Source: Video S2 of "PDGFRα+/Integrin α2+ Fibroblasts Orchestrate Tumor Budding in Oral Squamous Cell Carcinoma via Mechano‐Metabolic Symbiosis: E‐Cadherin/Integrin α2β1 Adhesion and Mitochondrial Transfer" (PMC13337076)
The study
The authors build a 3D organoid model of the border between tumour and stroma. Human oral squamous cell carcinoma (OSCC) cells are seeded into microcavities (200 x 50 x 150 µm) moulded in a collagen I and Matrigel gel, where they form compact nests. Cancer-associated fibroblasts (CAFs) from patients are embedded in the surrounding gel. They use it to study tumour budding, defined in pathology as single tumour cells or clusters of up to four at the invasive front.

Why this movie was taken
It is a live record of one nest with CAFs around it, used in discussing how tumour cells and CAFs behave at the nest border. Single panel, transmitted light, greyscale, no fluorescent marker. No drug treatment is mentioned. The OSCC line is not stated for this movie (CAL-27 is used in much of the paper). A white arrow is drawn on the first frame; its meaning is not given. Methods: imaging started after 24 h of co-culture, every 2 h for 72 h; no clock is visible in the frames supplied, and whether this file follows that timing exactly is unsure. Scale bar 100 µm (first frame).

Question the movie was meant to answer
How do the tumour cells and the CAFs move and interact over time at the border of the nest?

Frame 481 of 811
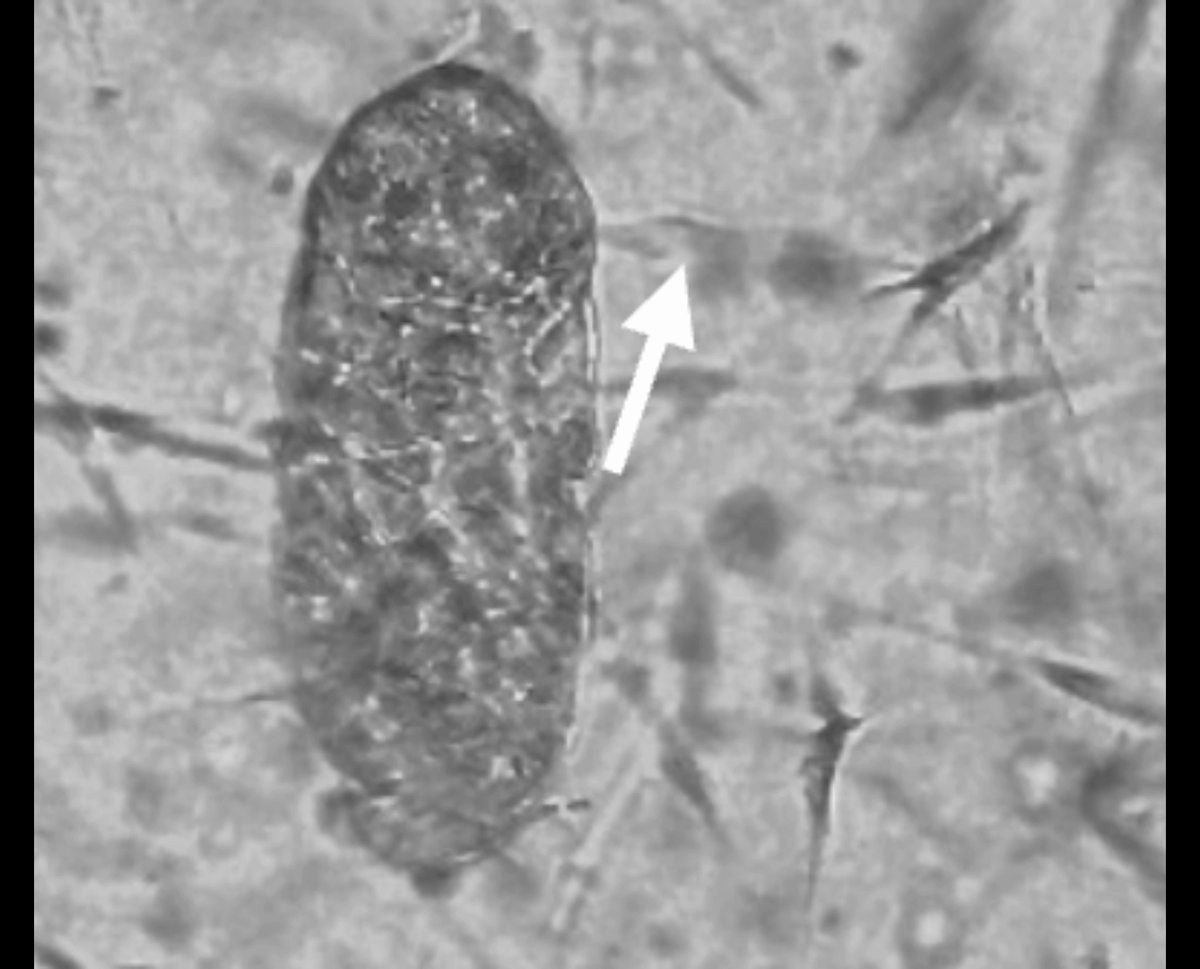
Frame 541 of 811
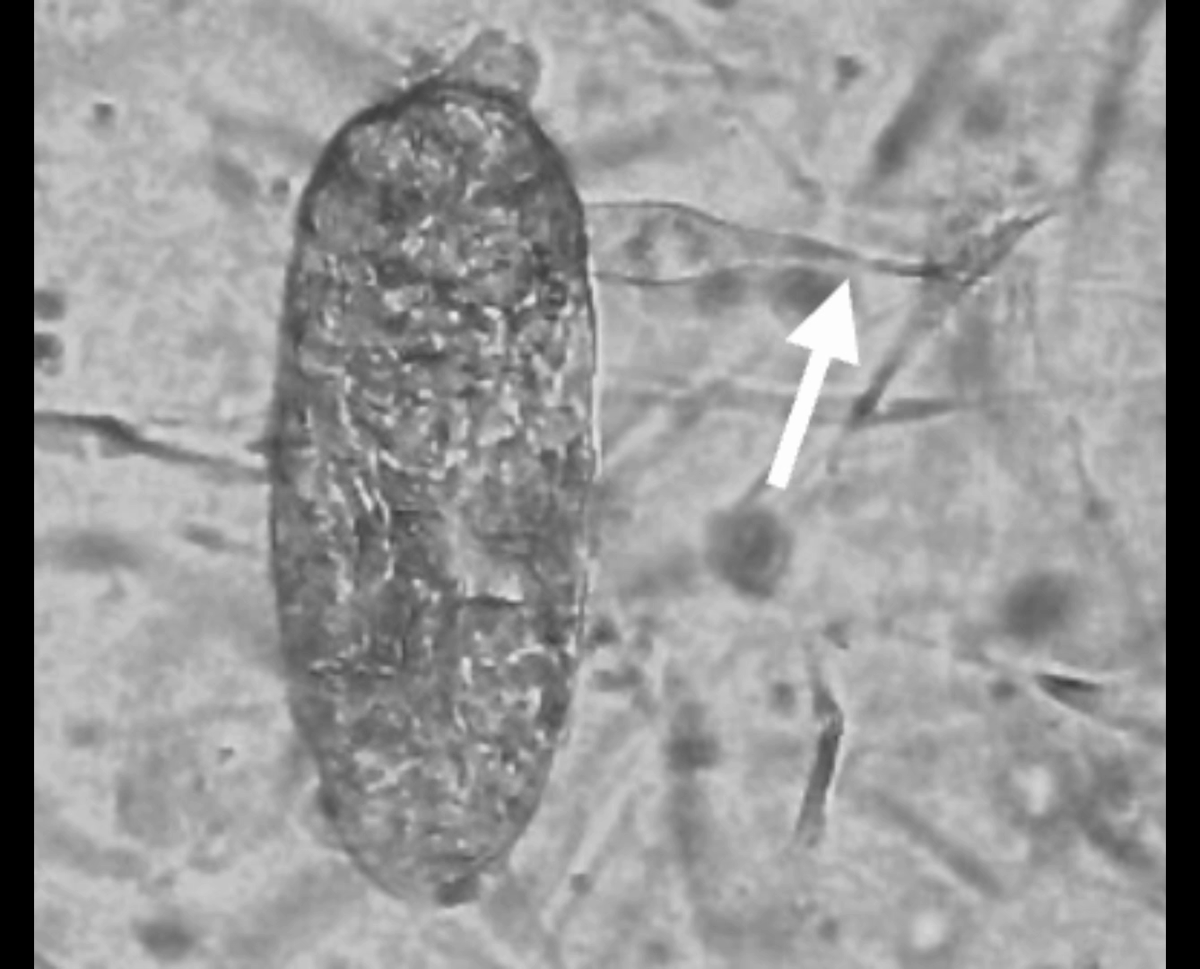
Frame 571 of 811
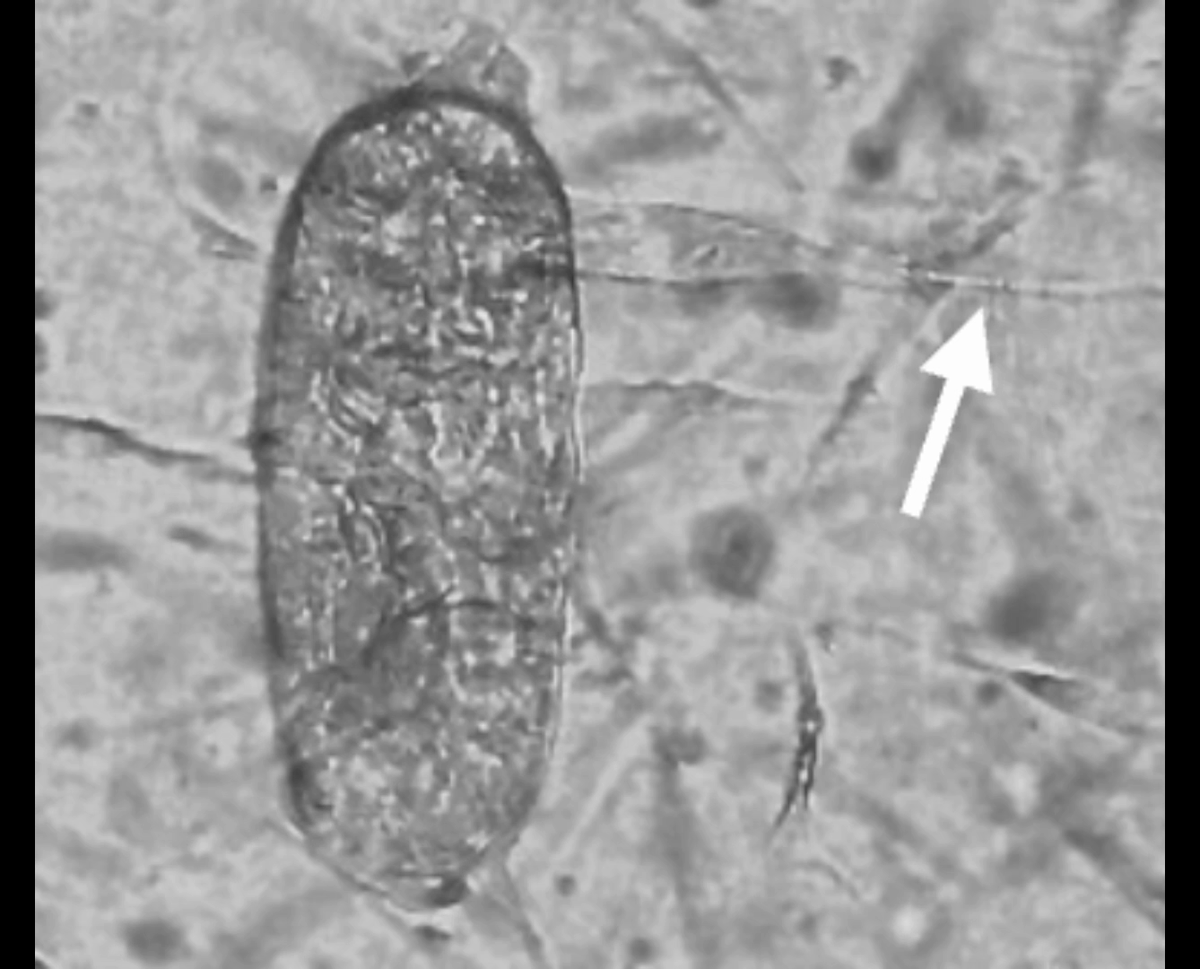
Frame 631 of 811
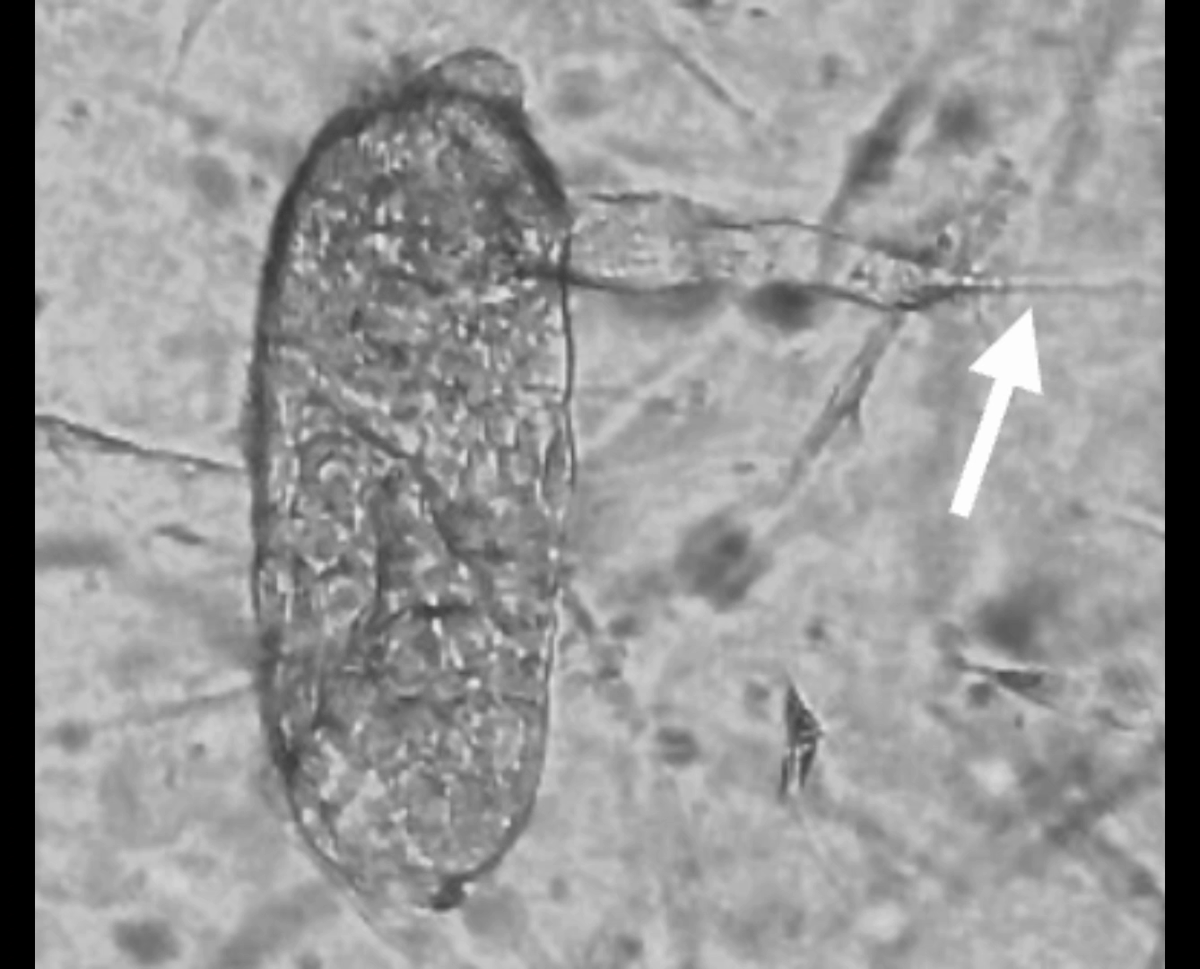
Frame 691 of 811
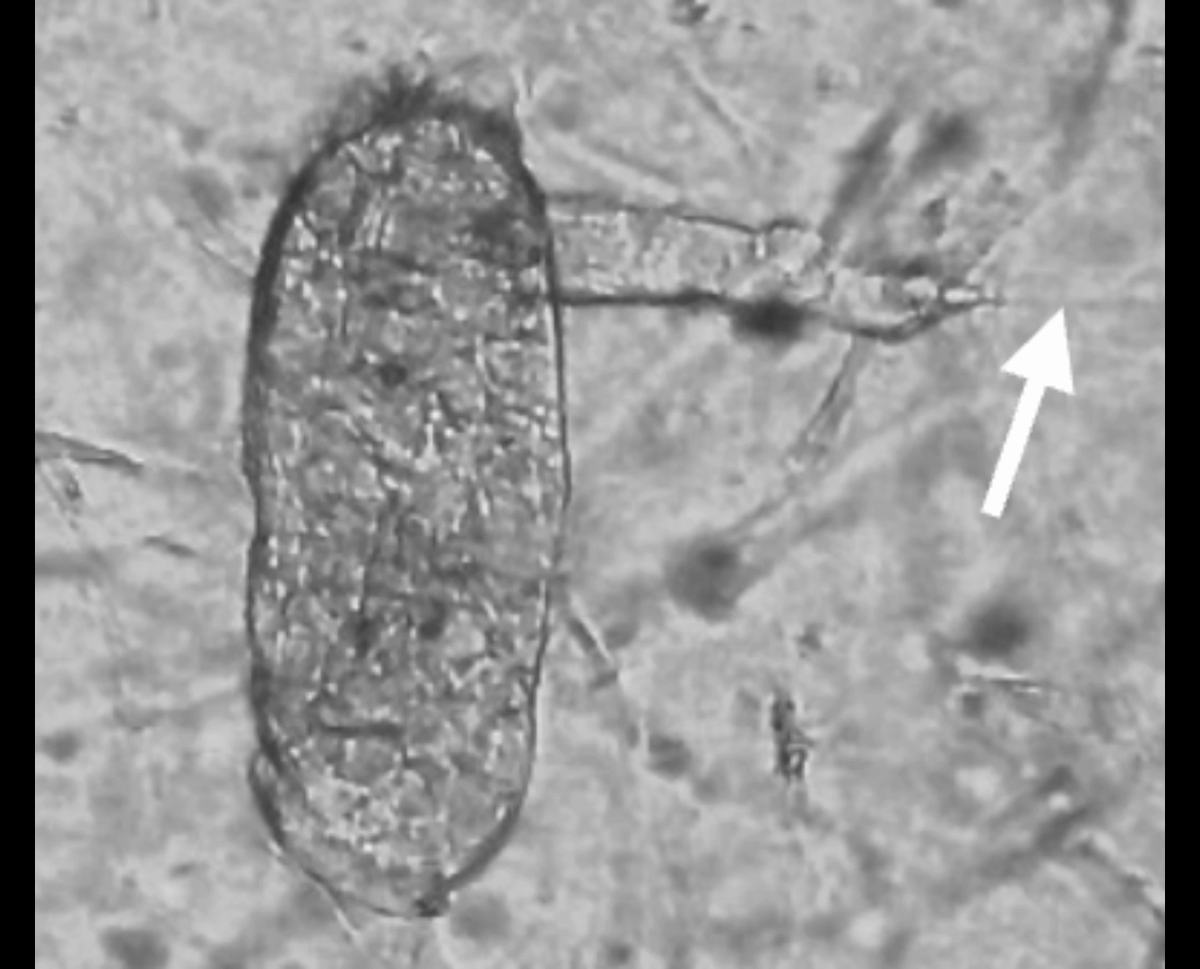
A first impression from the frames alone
The strand's walls appear before its granular contents: a channel filled later, or a thin flat cell. Seen: the structure starts as a pale wedge with two edges (481 to 514). It becomes a pale spindle (541) and then a nearly parallel-sided, mostly clear column (604). Granular contents reach the branched CAF only at 631 to 691. Inference: if the side walls are real before the contents arrive, this could be a tube opened in the gel and then filled by cells, or a thin sheet-like cell that thickens. Neither is the usual picture of a pointed leader dragging followers. A focus shift over the same period could produce part of this order.

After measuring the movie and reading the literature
Invading strand has contents from early on
In one movie of one tumour nest, a strand that seemed to be an empty tube filled later is already darker and more textured than the gel from 541 on, and probably from 481, so tumour cells moving out along a fibroblast path explain it better than an empty channel.

Three things cannot be tested in this file: which cells form the strand, whether a lumen exists, and true refocusing. There is one strand in one nest, recorded as 27 still images.

The reader's sequence is partly there. A pale wedge at 481-511 becomes a spindle at 541, a broad column at 601 and a granular strand by 661-721. It widens from about 14 to 25 µm near the nest, and its contents become more granular.

It does not look like a clear tube awaiting cells. I compared the interior with 283-1287 gel patches per image, leaving out dark fibroblast bodies. Texture exceeded every patch in 8 of 10 images, from 541 on, and the interior was darker than the gel median in 10 of 10. At 541 a nucleus-like body lies inside. A real cell-free gap in the other movie has gel-like texture and is as bright as or brighter than gel. At the far end, the upper wall is borderline at 601 and strong at 631, when contents also arrive.

Several results limit this. At 481 and 511 texture reaches only the 88th-94th percentile, so a faint first stage remains open in 2 of 10 images. With fibroblasts left in the comparison, early texture is not extreme. Intensity range is ordinary at 481, 511 and 601, and parts of the strand at 571 and 601 are as bright as or brighter than gel. The picture also sharpens over this time, but blurring later images to match the earlier nest left the strand too granular in 12 of 12 comparisons, some with little or no blur. The gain in contents is therefore probably real, and focus is at most a contributor; Gaussian blur only approximates defocus.

The likeliest biology is ordinary (about 0.8). A fibroblast process lay along this line beforehand, and a thin leading bud of what are probably tumour cells moved out and thickened. That the fibroblast made the path, or pulled, is inference. Video S1 shows no clear-tube stage, 0 of 1.

The paper reports fibroblasts contacting, retracting and pulling tumour cells, and cites Video S2 for fibroblasts detaching after leading. It does not discuss wall and content order in the passages read. All four supplements were opened; no figure could be seen. The nearest paper opened, PMC4782997, already shows carcinoma cells following fibroblast tracks. Only an undemonstrated brief faint stage is left as new.

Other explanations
1. Wide empty channel, filled later. For: two pale edges, texture at 481-511 not outside the gel range, contents increase beyond blur. Against: 8 of 10 images above all clean-gel patches in texture, 10 of 10 darker than the gel median, body at 541, unlike the S1 gap. Probability 0.05. A track only as wide as the CAF process is unresolved and not excluded.

2. Thin flat leading cell or cells that thicken or are joined by others. For: low contrast at 481-511, one bulge at 541, later width and granularity. Against: no depth information. Overlaps the best explanation; as a distinct sheet-like cell, about 0.2.

3. Focus change on an unchanged strand. For: nest and gel fine texture rise from 481 to 601 and the nest's bright fringe fades, noisily. Against: width and shape change, and blur matching fails in 12 of 12 comparisons. Gaussian blur is not true defocus. As sole cause 0.03; as a contributor about 0.5 (lowered after this test).

4. The strand is a CAF. For: CAF at the same site, no label. Against: broad, granular, continuous with the nest, separate dark bodies alongside. Probability 0.1.

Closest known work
Nearest: PMC4782997 (opened; same senior author), CAFs at the front and salivary carcinoma cells following their track into Matrigel; GM6001 blocked invasion of both. Same: CAF-led following. Differs: fixed endpoint after 48 h, no order of walls and contents. What is left as new: only a possible brief thin or faint first stage in one strand, not demonstrated.

PMC8375131 (opened): breast cancer cells follow fibroblasts in individual tracks from spheroids; it cites Gaggioli 2007 (not opened).
PMC9998089 (opened): SCC strand width set by MMP14 and junctions, with fibroblasts; no empty stage in the passages read.
PMC10431708 (opened): CAFs leave membranous tubules about as thin as collagen fibres; far too thin to be these walls.
PMC4499882 (opened): collective migration by pulling, collagen aligned ahead, no obvious proteolysis ahead.
Search hits only: PMC9110550, PMC7764466, PMC2816649.

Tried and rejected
Random-gel null including CAFs: inconclusive and against a strong claim. A first run of the new null and blur test gave no output and was rerun. The single nearby gel patch was replaced by 283-1287 patches per image, which weakened 481-511 and strengthened 541-751. The 451 region overlaps the drawn arrow and was discarded. The nest fringe was noisy, reversing at 541 and 781. My first claim that focus probably accounts for much of the granularity was lowered after the blur test.

